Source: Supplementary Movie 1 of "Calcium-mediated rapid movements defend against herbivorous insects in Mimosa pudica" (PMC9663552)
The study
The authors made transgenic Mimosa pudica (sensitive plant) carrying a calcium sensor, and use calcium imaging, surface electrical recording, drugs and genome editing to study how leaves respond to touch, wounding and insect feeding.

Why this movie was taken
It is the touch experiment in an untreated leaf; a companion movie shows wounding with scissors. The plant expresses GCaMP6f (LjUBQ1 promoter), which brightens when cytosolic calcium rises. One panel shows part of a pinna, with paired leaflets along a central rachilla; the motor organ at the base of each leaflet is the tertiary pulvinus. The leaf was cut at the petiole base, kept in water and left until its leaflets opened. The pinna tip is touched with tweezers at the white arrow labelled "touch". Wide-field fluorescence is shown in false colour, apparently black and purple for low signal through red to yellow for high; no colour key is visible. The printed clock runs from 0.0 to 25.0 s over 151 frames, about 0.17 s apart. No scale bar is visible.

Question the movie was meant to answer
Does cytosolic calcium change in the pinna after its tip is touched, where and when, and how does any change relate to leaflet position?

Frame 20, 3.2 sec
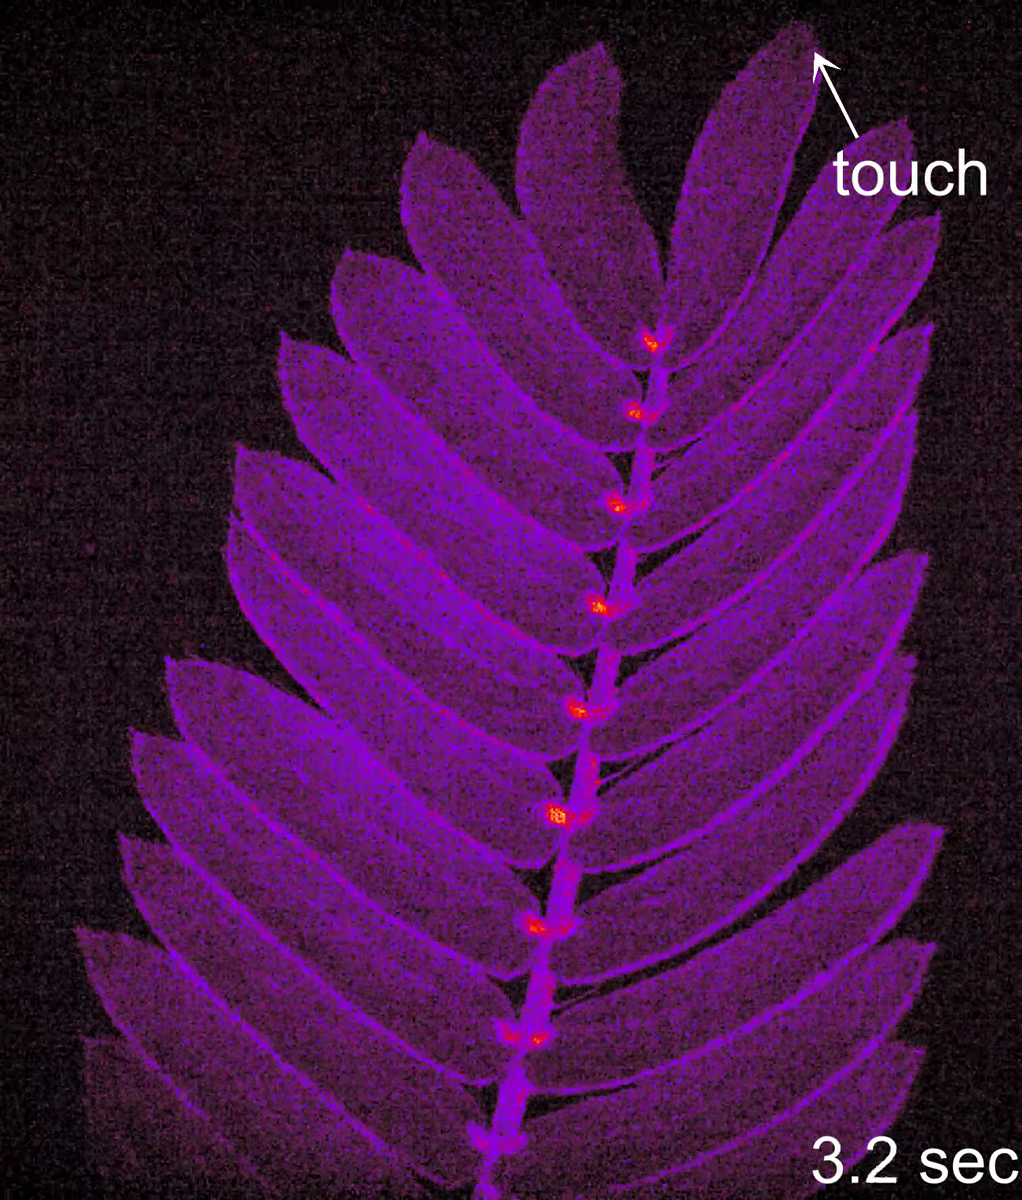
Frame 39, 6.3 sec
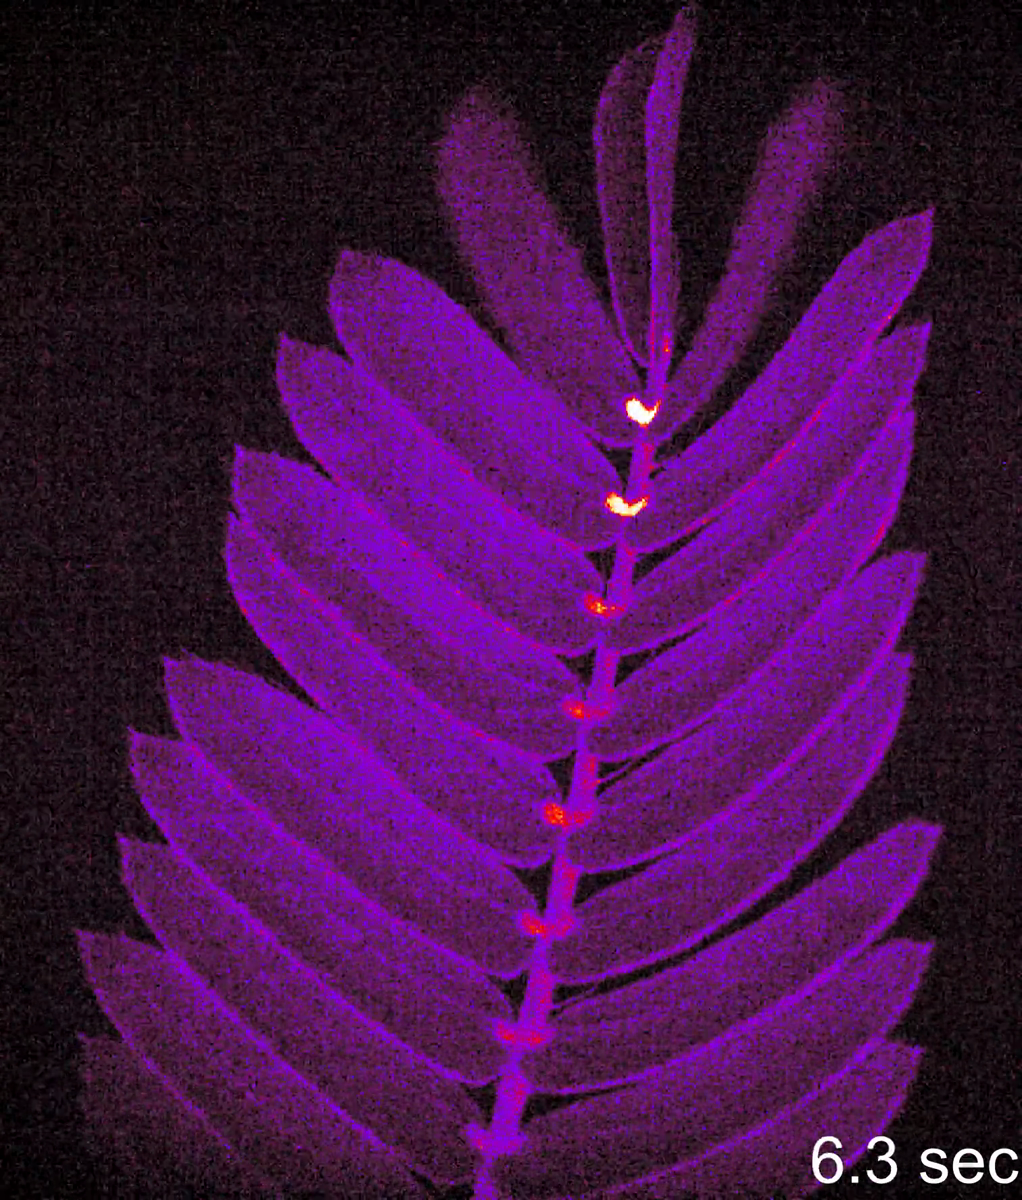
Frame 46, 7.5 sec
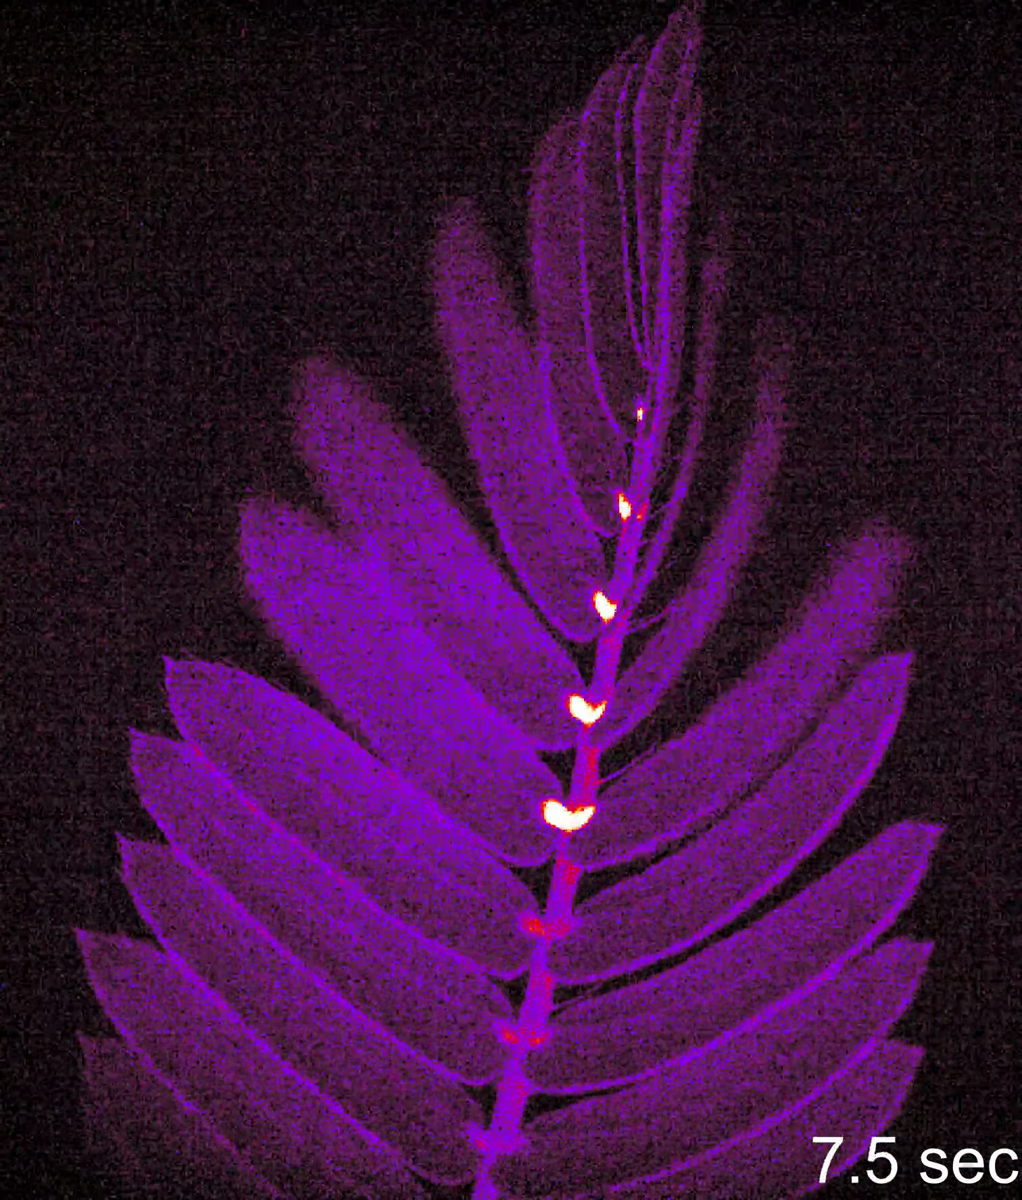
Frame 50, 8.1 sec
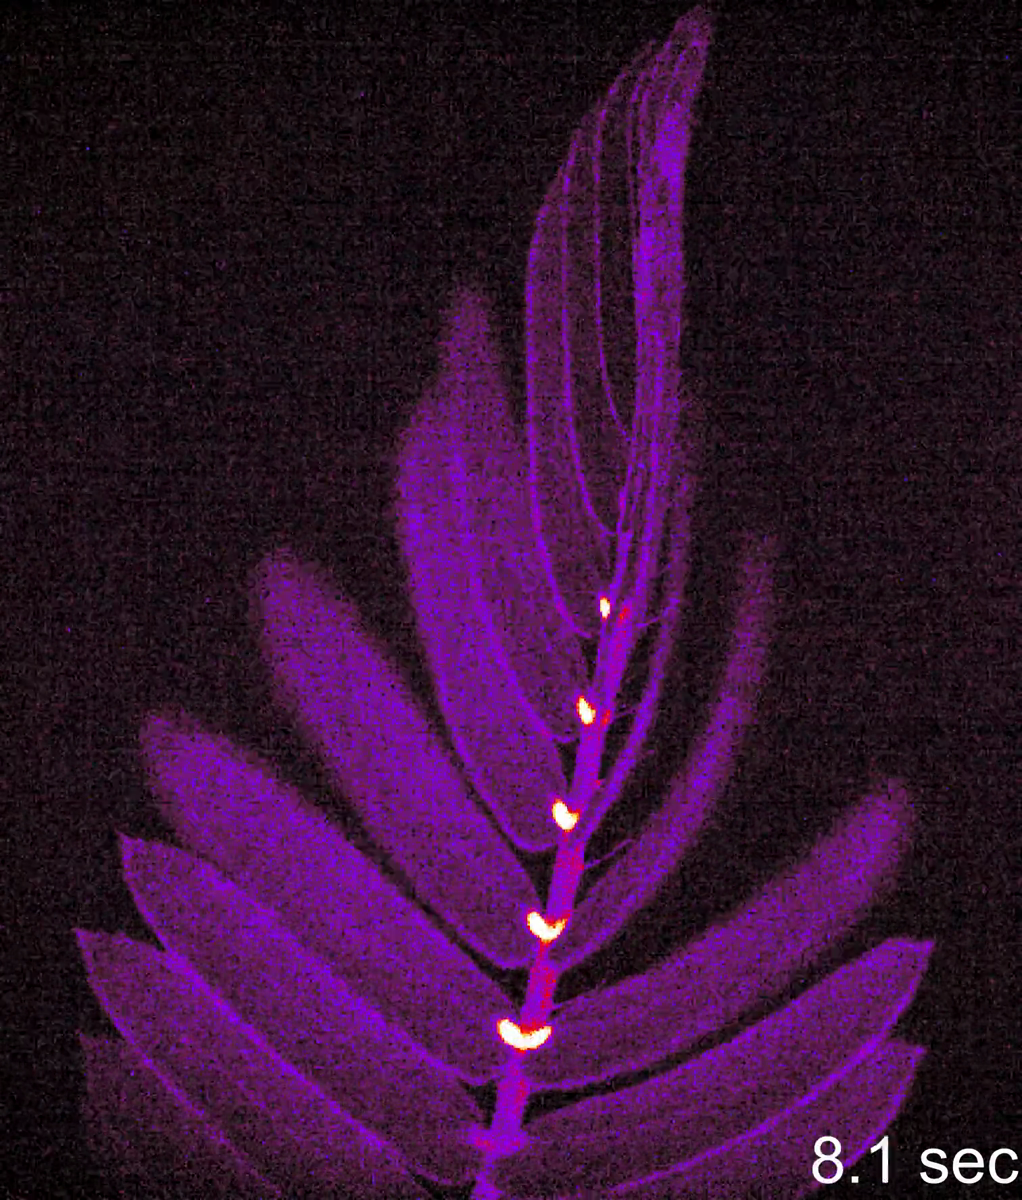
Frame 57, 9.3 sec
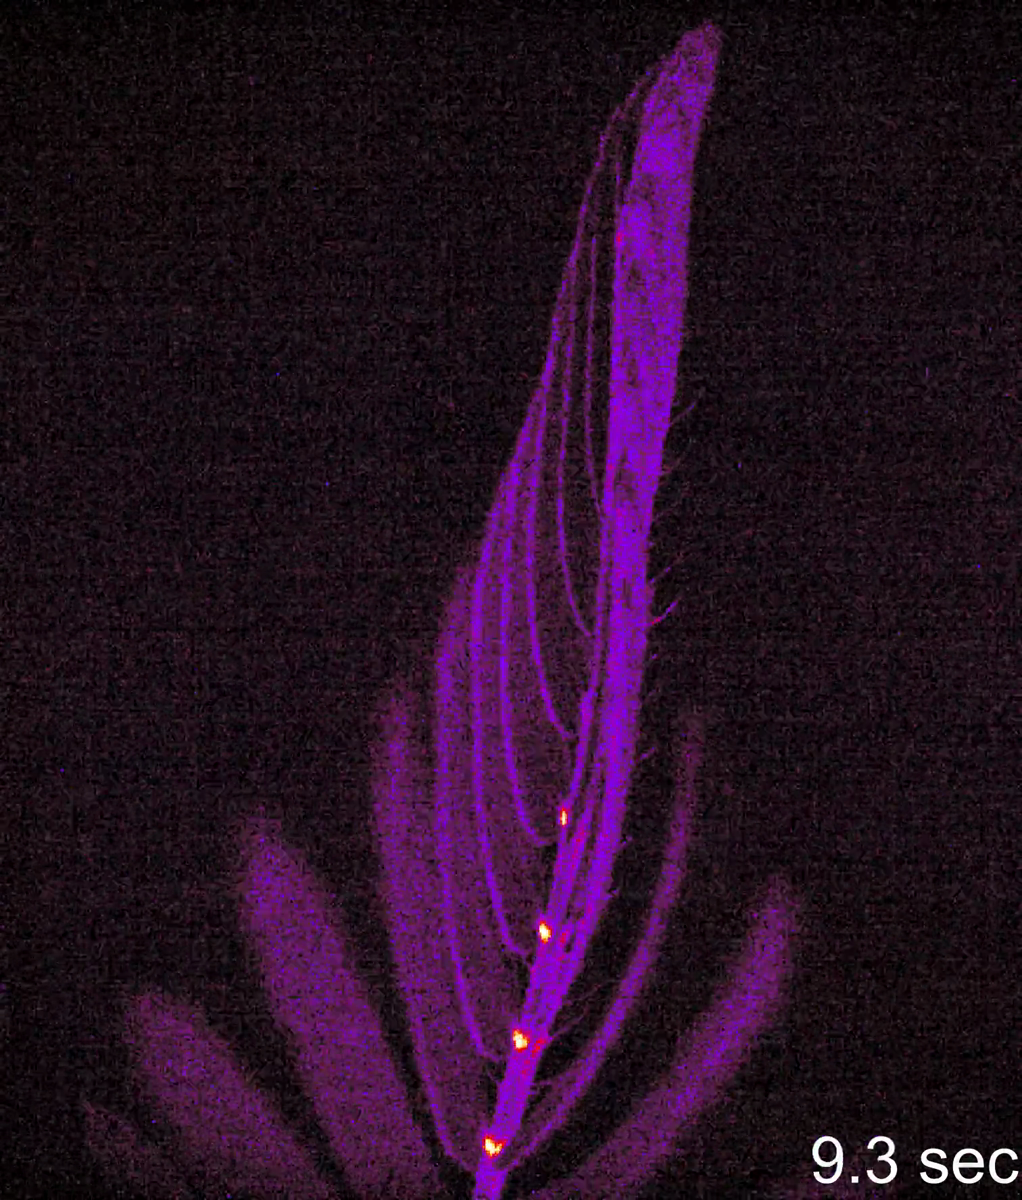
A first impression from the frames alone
One long pause of about 1 s before the signal leaves the terminal node, then about 0.3 s per pair. Seen: GCaMP6f flares in the terminal pulvini by 5.0 to 5.1 s. The second pair stays at rest at 5.6 s and flares only at 6.0 s, the third at 6.3 s, and later pairs follow in steps of roughly 0.2 to 0.4 s. The terminal-to-second distance along the rachilla is the shortest of all, so uniform conduction cannot explain the pause. Known: an action potential needs depolarisation of enough coupled cells to reach threshold. Inference: the terminal flare may not itself be the travelling signal; a slower build-up (receptor potential, summation or a chemical step) may have to charge the rachilla before a regenerative wave starts. The notes also report a longer terminal-to-second delay in the companion wounding movie, so the start site may be a general gate whose delay depends on the stimulus. One leaf only.

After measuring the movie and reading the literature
Tip leaflets react before the wave starts
In one touched and one cut sensitive-plant leaf, the hinges of the last leaflet pair lit up as the leaf was jolted, but the signal that folds the other leaflets started about 1 s (touch) or 9 s (cut) later, so the first flash may be a local response and not the start of the wave.

Not tested: no movie jolts a leaf without touching or cutting it, touch and jolt start together, and there is one leaf per stimulus. The cause below is therefore inference; the timing is measured.

Touching the tip of a sensitive-plant pinna folds its leaflets pair by pair. The reader noticed that the hinges (pulvini) of the last pair flash and that about a second passes before the next pair does. This is correct. The terminal pulvini saturate at 5.0 s and the second pair at 6.0 s; the seven later steps take 0.17-0.5 s each, although the first gap is the shortest. In three sharp frames the terminal node is saturated and the second is at rest.

The wounding movie shows a longer pause: 5.0 s for the terminal pair, 14.0 s for the second, then 2-4 frames per node, in a pinna that moves by at most 0.5 px meanwhile. So in 2 of 2 tip stimuli the wave leaves late, and in the wounded leaf a flash with folding did not promptly launch a wave. That supports the reader's idea that the terminal flare is not itself the travelling signal.

What sets off the flare? In both movies it coincides, within a frame, with a shove of about 20-30 px. In the wounding movie the cut is visible at frames 25-26, but the node saturates only at 31, with the shove. Tertiary pulvini are known to have mechanoreceptor cells. A local reply to the jolt is my preferred reading, but a fast signal from the cut is not excluded.

What fills the pause? For touch, a steady wave from the leaflet tip would do: nodes 2-9 fit 329 px/s (about 6.6 mm/s; the paper gives 5.87), and run back to the touch they start 345 px above the terminal node, against a leaflet length of 348 px. But other node subsets give 222-553 px, and the paper's wound speed in veins, 1.31 mm/s, would need about 5 s. For wounding, transit alone fails: rachilla speed cannot explain 9 s, and vein speed covers about 4 s. A latency at or near the wound is likely, in line with the 7-8 s in Fig. 2c. A slow start, the second half of the reader's inference, therefore remains open; nothing places it at the terminal node, and no build-up was seen there (weak).

The paper's Fig. 1b contains the gap without comment; Supplementary Fig. 8a is too coarse. Next test: jolt the pinna without touching the leaflet, or hold the rachilla still and touch the tip, imaging the vein from below.

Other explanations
A. Slow start or latency before a rachilla wave (the reader's reading). For: 5-6 s of the wound delay is not covered by transit; nodes 2-5 are slower than the rest in touch; Fig. 2i shows an action potential at e1 about 6 s after touch, though the distance to e1 is not given. Against: no ramp seen (weak null); touch needs no latency if leaflet conduction is about 6 mm/s. About 25% as main cause of the touch pause; some latency in wounding is likely. Whether it sits in the leaflet or at the terminal node is untested.
B. A second, later contact starts the wave. Against: displacement at most 1 px in touch frames 34-42 and 0.5 px in wound frames 42-85. About 5%.
C. Blur or display artefact. Against: sharp frames 34-36 with node 2 at rest and terminal saturated; clock even. Under 5%.
D. One wave meeting one slow internode. Against: 72 px/s in touch, 7 px/s in wounding over the same internode. About 5%.
E. The terminal flare is driven by a fast signal from the touched or cut tip, not by the jolt. For: wound flare is 0.8-1.0 s after the cut, so about 240 px would need only 5-6 mm/s, a published rachilla action-potential speed. Against: in touch the flare is within 1-2 frames of contact, needing about 20 mm/s or more; in wounding it coincides with the jolt. About 20%.

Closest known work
PMC9663552 (source, opened): same movies; gives the 1.31 mm/s vein wave and 5.87 / 4.13 mm/s rachilla waves; does not discuss the early terminal flare.
Nearest outside paper opened: PMC7284940 (by keyword): review; tertiary pulvini have mechanoreceptor cells giving a receptor potential and coupled to motor cells (citing Visnovitz 2007, not opened). Same: direct mechanical triggering of a tertiary pulvinus. Differs: in the passages read, no calcium imaging and no comparison with wave timing.
PMC10198565 (opened by keyword): conduction block and summation at the petiole-stem junction; 10-25 s gap between action and variation potentials after cutting. Same: local excitation that does not spread onward, gaps after cutting. Differs: another junction, electrodes.
PMC8857258 (abstract only): Venus flytrap trigger hair; related theme.
Left as new: only the timing, 1 s and 9 s between terminal flare and wave start, in one leaf each.

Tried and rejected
Rachilla brightness as readout of a build-up: no ramp, but insensitive. Kymograph of the folded wounded leaflet: nothing travelling. First terminal trace in the wound movie was read at the wrong place (a check begins its list at node 2); repeated at the right place. Back-extrapolation to the tip as proof of transit: dropped to 'compatible', because subsets give 222-553 px in touch and wounding fails outright. Movie 3 (one node), Movie 5 (mid-pinna leaflet from below, near saturated), Movies 17 and 18 (insect hides the start) cannot test the pause. Which terminal pulvinus fired first in frame 31: left looks first, but blur prevents a claim.

